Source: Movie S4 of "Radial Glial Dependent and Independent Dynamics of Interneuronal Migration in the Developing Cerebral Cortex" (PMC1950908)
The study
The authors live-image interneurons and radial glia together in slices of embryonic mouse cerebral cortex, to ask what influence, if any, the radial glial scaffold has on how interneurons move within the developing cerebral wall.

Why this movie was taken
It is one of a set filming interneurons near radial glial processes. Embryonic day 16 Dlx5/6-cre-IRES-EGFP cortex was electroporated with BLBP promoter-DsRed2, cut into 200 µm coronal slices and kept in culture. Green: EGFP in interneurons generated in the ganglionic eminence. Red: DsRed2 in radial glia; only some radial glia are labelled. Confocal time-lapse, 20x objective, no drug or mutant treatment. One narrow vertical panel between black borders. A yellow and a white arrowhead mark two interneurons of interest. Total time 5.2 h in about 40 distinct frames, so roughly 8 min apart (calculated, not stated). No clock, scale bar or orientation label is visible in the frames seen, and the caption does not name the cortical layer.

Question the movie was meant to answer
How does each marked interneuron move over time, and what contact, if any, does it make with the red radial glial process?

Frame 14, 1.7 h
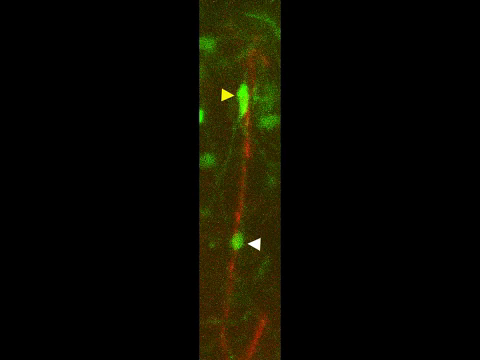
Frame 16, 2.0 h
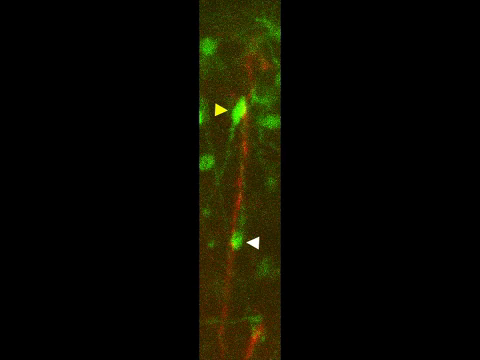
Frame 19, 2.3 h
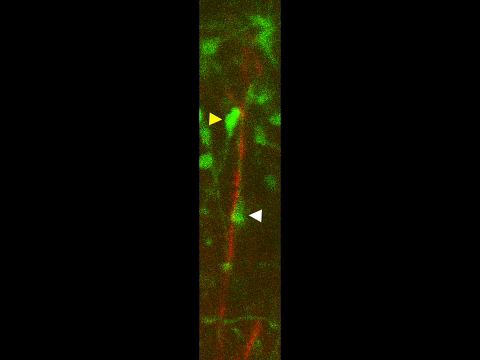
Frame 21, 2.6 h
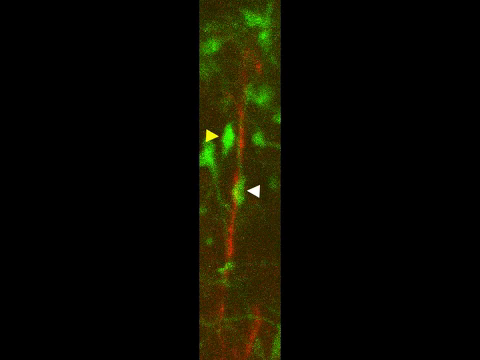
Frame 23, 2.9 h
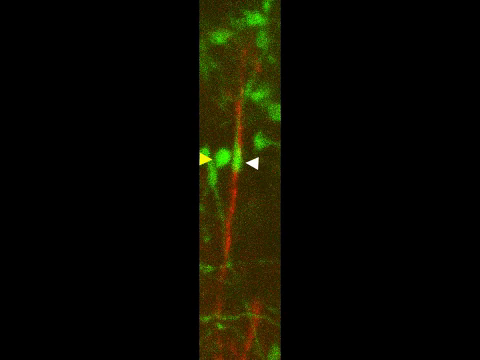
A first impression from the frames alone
An EGFP strand beside the glial fibre appears to link the white-arrowhead cell to the neighbour where it later turns off. Seen: from about 1.7-2.3 h a thin EGFP line runs beside the DsRed2 fibre. It seems continuous from the tapered end of a nearly stationary interneuron down toward the white-arrowhead soma. The marked cell then makes its fastest sustained advance (2.2-3.2 h) along that line, and leaves the fibre at that same neighbour (3.6-4.2 h). Inference: the working substrate could be another interneuron's process lying alongside the glial fibre, or the marked cell's own leading process may have found that neighbour early. Either would explain both the fibre-hugging run and the place of the exit, which glial guidance alone does not. The notes assign the strand to one cell or the other but do not connect it with the exit.

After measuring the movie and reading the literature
The linking strand is probably the cell's own process
The green line that seemed to tie a climbing interneuron to a neighbour is, along the glial fibre, best explained as the climber's own leading process, used up as the cell body follows it; near the neighbour it overlaps that cell's own short process in the image, so the cause of the exit stays open.

Limits first. The movie is two-dimensional and unperturbed, so contact in depth and cause cannot be tested, and the main case is one cell. One test also went partly against my reading: beside the neighbour, the green line outlasts the passing cell.

Migrating interneurons send a leading process ahead and draw the cell body into it. Is the green strand ahead of the white-arrowhead cell that process, or part of another interneuron used as a track?

The strand is real: 11-18 grey levels above background at the frames measured in 14-19, and not red bleed-through. It joins the tapered front of the soma.

A stationary neighbour's process should usually remain after the soma passes; a leading process should be used up. In 2 of 2 clean windows on the fibre the signal rises, jumps as the soma enters and then falls to background, apart from later passing cells. A third window was spoilt by the yellow-arrowhead cell. So on the fibre the strand is most probably the cell's own (about 88%).

Nor does it end at the neighbour. At y62, beyond it, a thin line is present in 5 of the 6 frames 24-29, about 0.65 h before the soma turns off, and is gone after the soma passes. Between these, at y74-80, the line is bright before and after the soma passes: here it overlaps the neighbour's own hooked process, which stays. The thin part beyond is therefore less securely assigned (about 70%).

What the first reader inferred is thus partly supported. An interneuron track along the fibre is unlikely. An early arrival of the process at the exit region is likely. That it 'found' the neighbour, and that this set the exit, is untested; the soma does pass over the hook in projection, but a red glial spot lies nearby too, and most glia may be unlabelled.

Of 3 other movies opened, 1 repeats it with measurements: in S3 the process on the fibre is used up at two windows, and a line 9-13 px off the fibre is present in 5 of 5 sampled frames before the cell detaches. S5 shows a turn along a branch by eye; S8 does not resolve it. An unmarked descending cell in S4 is suggestive only.

The source paper reports the climb and treats leading-process orientation as an index of direction; Fig. 2B shows the S3 cell. Figs 1, 3, 8 and S1 do not show the S4 cell. A review states that the stabilised leading branch sets direction. What is left is one descriptive detail; a role for the neighbour I put at about 12-15%.

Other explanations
1. The fibre strand is the neighbour's process used as a track: about 7%. For: in frames 16-19 it seems to start at the neighbour. Against: it vanishes behind the soma in 2 of 2 clean windows; a neighbour's process retracting in step with the soma is not strictly excluded. 
2. The cell's own process meets the neighbour's hook and this helps set the exit: about 15%, compatible with the main reading. For: the soma's exit path (x 249-250 at y74, frames 30, 32) coincides with the hook's position before and after within a few px. Against: no depth data, no perturbation, n = 1; the S3 exit, the only other one measured, was not examined for a neighbour. 
3. The exit follows a glial branch: not excluded. For: red at (258-262, y61-70), 77-110 against background 54. Against: the red is a separate spot; red is near background at y85-92 in frames 22-28 and at y50-55. Unlabelled glia cannot be seen. 
4. Bleed-through or artefact: under 1%.

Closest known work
Nearest: PMC1950908 (opened), the same movie: use of the fibre, long leading processes and detachment are reported; only the S4 detail (process off the fibre before the soma, beside a neighbour's hook) is unstated. 
PMC4396449 (review, opened at passages): branched leading processes, a stabilised branch sets the new direction (citing Martini et al. 2009, which I did not open). Same principle; no glial fibre exit. 
PMC11412908 (opened at passages): reorientation from tangential to radial with extension of new protrusions and retraction of old ones. Same principle; PAK3 manipulation, no glial imaging. 
No match for an interneuron process used as a track in the titles and openings of two searches; this is not proof of absence. Left as new: no principle, one descriptive detail.

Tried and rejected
Bleed-through: rejected. Strand persisting behind the soma: absent in 2 of 2 clean fibre windows, but present beside the neighbour, y74-80. My y55-72 window is weak: 7-15 in frames 22-28 against a control of 2-8, and 7-10 already in frames 15-17 but -4 at 18; I rely on the row trace in a check. Control track reached 14-18 at times and 55 where other cells crossed. Fibre trace unreliable above y100 and below y285, so the upper path was set by hand. In a check the upper windows for frames 24-27 were inverted and 20-22 contaminated; not used. The unmarked descending cell: its window at y246-258 reads 14-18 ahead of the soma (frames 20-24), 24-39 with it, 2-3 after; but the two windows above are noisy, and signal on its exit path is only 7-18 in frames 26-28, so I do not count it as a repeat. In S3 the y60-80 and y100-120 windows do not show clean use-up because the soma parks nearby.

